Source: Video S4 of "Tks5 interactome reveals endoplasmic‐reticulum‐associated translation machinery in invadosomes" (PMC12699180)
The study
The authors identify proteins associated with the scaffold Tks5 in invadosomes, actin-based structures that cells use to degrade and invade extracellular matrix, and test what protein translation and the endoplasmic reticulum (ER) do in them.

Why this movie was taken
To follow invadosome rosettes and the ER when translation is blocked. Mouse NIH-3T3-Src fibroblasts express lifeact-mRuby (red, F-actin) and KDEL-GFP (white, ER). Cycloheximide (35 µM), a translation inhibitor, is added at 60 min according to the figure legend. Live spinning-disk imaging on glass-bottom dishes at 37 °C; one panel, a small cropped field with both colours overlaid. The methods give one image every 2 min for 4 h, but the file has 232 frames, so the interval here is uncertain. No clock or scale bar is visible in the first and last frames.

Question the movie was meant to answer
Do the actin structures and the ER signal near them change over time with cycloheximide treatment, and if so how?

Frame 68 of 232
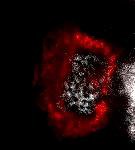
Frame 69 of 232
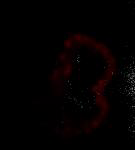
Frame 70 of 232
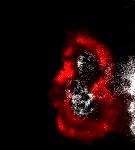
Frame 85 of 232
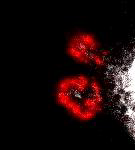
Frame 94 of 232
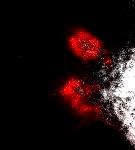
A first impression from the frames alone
Abrupt switch from fast to slow remodelling in both actin and ER just after the frame 69 disturbance. Frames: up to frame 70 the rosette redraws its rim almost every frame. By 74-85 the actin persists from frame to frame, and my earlier notes put neighbouring-frame F-actin overlap at about 36% before and 76% after. The ER network steadies too. Inference: a drug effect on a short-lived regulator is possible at about 1 min per frame. Because two unrelated structures slow together next to a dimming event, a change in acquisition interval after drug addition is an equally serious explanation, and it would alter every rate read from the movie. Compact shape alone could raise actin overlap but would not easily steady the ER.

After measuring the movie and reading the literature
Actin rim slows abruptly as rosette collapses
In one actin rosette of one cycloheximide-treated cell, the restless outer edge slowed three- to four-fold per frame within about three frames as the ring pinched and collapsed, whereas fine ER texture in the cell body showed no slowing; without frame times or a vehicle movie the cause is untested.

Three tests that would settle this finding cannot be run here: there are no frame timestamps, no vehicle movie and no second treated cell. What follows is one rosette in one cell; none of the four untreated movies shows a comparable step.

Up to frame 70 the rosette is a large ring whose rim spreads, retracts and breaks almost every frame. Over frames 70-75 it pinches and becomes two compact actin bodies, which persist and slowly fade. Neighbouring-frame actin correlation rises from about 0.7 to 0.96. Because compact blobs overlap more than rings, I also measured outer-edge movement: about 5 px/frame before, 6.4 from 70 to 71, then 2.4, 1.6 and about 1.3, at any of three thresholds. One cruder measure, relative hull change, showed no slowing.

The ER half of the claim does not hold as stated. Whole-field and unfiltered cell-body ER correlations do rise, but ER covers nearly three times more of that strip later. Fine cell-body texture, compared only where the network is resolved, is not steadier afterwards (0.408 versus 0.394), and near the boundary it is slightly less steady. Halving the late frame rate drops it to 0.23, so a two-fold change should show. The test is weakened by a static component in frames 46-68, and ER inside the ring, restless before, cannot be followed afterwards. A change in frame interval is therefore less likely, at 25-30%, but not excluded. Two other dim frames, 16 and 129, carry no slowing.

Drug timing was misread. Low points in the Fig. 6A right plot match frames 1, 16, 59, 69 and 129 with one offset. On that axis cycloheximide was added about ten frames before this file begins, and frame 69 falls about 78 min after addition. That axis may be frame number rather than true time, and panels labelled T120 and T180 are in reverse movie order.

My reading, at about 60%, is local: a mobile ring collapses and stops spreading. Collapse without reformation is in the paper, and pinching of untreated Src-fibroblast rosettes is known. Only the abrupt fall in rim speed is left as new. The fast phase exceeds all six untreated rosettes measured, in unverified pixel scale, and the one untreated collapse slowed only mildly. Cause and mechanism are untested.

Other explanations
1) Acquisition interval shortened near frame 69 (about 25-30%). For: dim frame in both colours, abrupt step, fast phase unusual against S1-S3, unfiltered ER correlation rises too, methods (2 min for 4 h) do not fit the file. Against: cell-body ER texture is not slower per frame, with a subsampling control; 70 to 71 still moves 6.36 px; dimmings at 16 and 129 carry no slowing; the plotted axis is uniform, though it may be frame number only. Not excluded: early ER is sparse, hazy and partly static. Timestamps would decide.
2) Immediate drug effect at frame 69 on a short-lived regulator (under 5%). Against: Fig. 6A alignment puts addition before the file starts. A delayed effect, about 80 min later, is a possible cause of the best reading and untested.
3) Shape or size alone (about 5%). For: compact blobs overlap more, and a smaller outline moves fewer pixels. Against: the hull fell from about 7,200 to 4,000 px, a linear factor of only about 1.3 (inference), against 3.5-fold slower edge; the ring at 45-50 (hull about 6,700-7,300) moved 3.5 px/frame and the early spots of 2-15 moved 3.0.
4) Focus shift or light damage at 69 (about 5%). For: both channels dim. Against: brightness recovers at 70 with a full ring and fast motion.

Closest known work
Nearest: PMC12699180 (source, opened) reports the collapse in this same movie; left as new is only the abrupt fall in rim speed in this 1 rosette. PMC5765046 (passages opened): untreated Src-NIH3T3 rosettes become concave and divide by fission, attributed to myosin II contractility; median lifespan 204 min, 78 min between fissions; same kind of pinching, no translation block, no rim arrest in the passages read. PMC5966458 (passages opened): same cell line, translation inhibitors affect rosette formation in concentration and time-course assays; no rim speed in the passages read. PMC5087682 (passages opened): short-lived refilins affect lamellipodial dynamics in other cells; a lead only. PMC3857171 (abstract opening only): dynamin loss disorganises invadosomes.

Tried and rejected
Whole-field ER correlation as evidence of ER slowing: not accepted, because texture in resolved cell-body ER shows none. Relative hull change: gave no slowing (0.137 in 17-45, 0.05-0.06 in 45-68, 0.126 in 75-100), which is against the step; set aside because blobs crossing the threshold make the late hull jump. High-passed ER texture without masking: 0.58-0.67 before, 0.58 after, with a static component in 46-68. Fig. 6A panel labels as a clock: rejected, out of order. Literature: no close hit among listed results for translation inhibitors and ER tempo or rosette expansion under translation block. Image scales of S1-S3 were not verified, so speeds across movies, in pixels per frame, are only indicative.

